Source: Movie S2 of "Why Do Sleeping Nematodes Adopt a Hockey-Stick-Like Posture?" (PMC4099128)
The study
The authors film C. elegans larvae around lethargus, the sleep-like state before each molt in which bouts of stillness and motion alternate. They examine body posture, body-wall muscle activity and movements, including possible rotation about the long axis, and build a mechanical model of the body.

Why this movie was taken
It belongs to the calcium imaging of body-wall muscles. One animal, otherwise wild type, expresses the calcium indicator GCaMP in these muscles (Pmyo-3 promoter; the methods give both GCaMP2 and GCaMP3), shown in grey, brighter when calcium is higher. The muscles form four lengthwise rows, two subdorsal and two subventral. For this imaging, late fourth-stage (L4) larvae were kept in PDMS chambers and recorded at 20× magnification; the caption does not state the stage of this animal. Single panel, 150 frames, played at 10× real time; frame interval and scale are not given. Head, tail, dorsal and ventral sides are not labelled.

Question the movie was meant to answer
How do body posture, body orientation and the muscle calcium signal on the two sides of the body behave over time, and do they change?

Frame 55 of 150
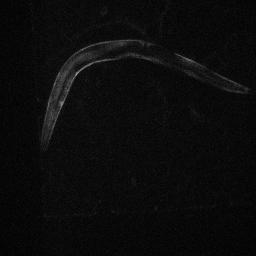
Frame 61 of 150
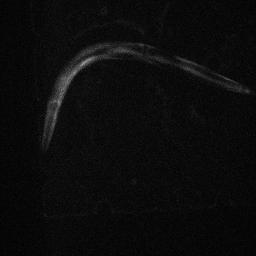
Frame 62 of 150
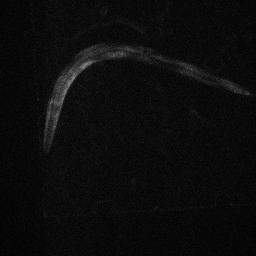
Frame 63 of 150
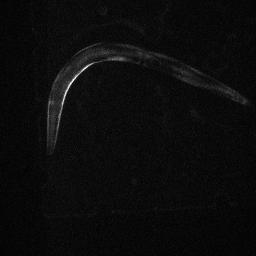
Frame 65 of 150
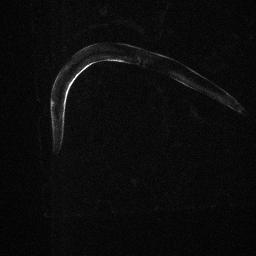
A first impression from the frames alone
The larva rolls about a half-turn in place, so the same curve ends up bent toward the opposite body side. Seen: the bright mark near the bent-half tip goes from the concave to the convex edge. The midbody gap with paired spots goes from the convex to the concave edge. The curve hardly leaves its place and the animal does not travel. Inference: the bend reverses sign in the worm's own dorsoventral frame with no intermediate straightening and no travelling wave. Crawling worms reverse bends by passing waves along the body, so this is a separate way to swap which muscles line the inside. The cause is not shown.

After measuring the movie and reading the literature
Sleeping worm larva rolls over without unbending
A worm larva resting before its molt turns about half-way round its own long axis while keeping its bend, so the side that was outside the bend ends up inside; this is the 'flip' that the source paper is about and that this movie was published to show.

During lethargus, the sleep-like state before each molt, C. elegans larvae lie still and now and then turn from one side to the other. The first reader saw such a turn in Movie S2 and inferred that a bend can pass to the opposite body side without being undone. Both points hold, and both are already in the source paper.

What could not be tested comes first. There is no lateral marker, so I can show that landmarks changed sides but not an exact half-turn. Head, tail, stage and cause are not visible, and there is one animal and one event.

Within those limits the pixels are clear. After straightening the body, the bright mark lies on the concave side in 61 of 61 frames before the roll, part-way across in frame 62, and on the convex side in 88 of 88 frames after; crops show it crossing the face of the body. The muscle gap goes the other way: convex side in 55 of 55 early frames, concave side in 85 of 85 late frames. Opposite moves in the same frames mean rotation, not brightness swapping edges. The bend keeps its sign in 150 of 150 frames, with mean curvature no lower than 3.82 per body length during the roll. Frame differences rise and fall smoothly, so this is not a splice.

Some measurements narrow the claim. Total bend dips from 2.10 to 1.72 radians. The midline moves about 2 pixels during frames 58-62, but up to 19 by frame 65 as the bent-half tip swings in, so 'in place' fits the roll and not what follows. Changes also start about ten frames before the stated window.

Movie S1 shows a second flip by eye, organs changing sides with the bend direction unchanged, although a crude mask overlap of 0.59 does not confirm that it stays in place. The authors' flip model keeps its bend and their swing model straightens.

The paper describes 180-degree flips, cites Movies S1-S2 for them, captions this movie as a flip, and models outer muscle rows becoming inner rows with posture kept. It draws the same contrast with propagated bends. PMC5384828 later tied flipping to SIA sublateral motor neurons.

A small opening remains: muscle calcium through a flip is not plotted. The bent half brightens before the mark crosses, but rows turning toward the objective would look alike. A second, calcium-independent colour in many staged flips would separate them.

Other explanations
(a) Brightness swapping edges with no rotation. For: muscle calcium does change. Against: the mark is seen part-way at frame 62 and the anatomical gap swaps too. About 1%.
(b) Spliced or mirrored frames. Against: smooth frame differences, fixed background marks. Under 1%.
(c) Unbending and re-bending the other way. Against: curvature at s30-60 stays at or above 3.82 through frames 46-70; swing model S4 straightens. Under 1%.
(d) Travelling body wave. For: the bent-half tip moves up to 19.5 px by frame 65. Against: the landmarks have crossed by frame 63, and mean displacement is 2.2 px to frame 62. Under 1%.
(e) External force as the trigger. Cannot be tested; background features do not move. A few percent; it would not change the observation.

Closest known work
PMC4099128 (opened, whole text; the source): same movie, event, geometry and contrast with locomotion. Left over: only per-frame numbers.
PMC5384828 (opened, passages only; eLife 2017): 180-degree flips in sleeping L1 larvae with almost no x-y movement; SIA sublateral motor neurons are active during and required for flipping, and their activation induces it in a fraction of trials. Differs: neuron calcium in L1; no muscle calcium in the passages read. It bears on the cause, which the first reader called not shown.
Singh and Sulston 1978: cited in both as the early report of flips (not opened).
PMC6955759: abstract only, mentions lethargus-associated flipping.
Nothing in the flip itself is left as new.

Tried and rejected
First automatic score for the paired spots had no contrast; replaced by the side-of-gap test. A mis-pick of the mark at frame 72 went away with a narrower search window. My earlier statement that curvature never fell below 3.9 came from alternate frames; the all-frame minimum is 3.80 at frame 33, before the roll, and 3.82 during it. Bent half leading the far half: not clear, because onset is at frame 50 for s86-98 but 61 for s98-112. Intensity bands near the bent-half tip after frame 68 are unreliable (midline off centre). The Movie S1 mask overlap (0.59) neither supports nor excludes 'in place': area changed by 13% and the mask was not validated. Head and tail: not decided. Frame interval: not given. Two searches on rolling were largely unproductive.

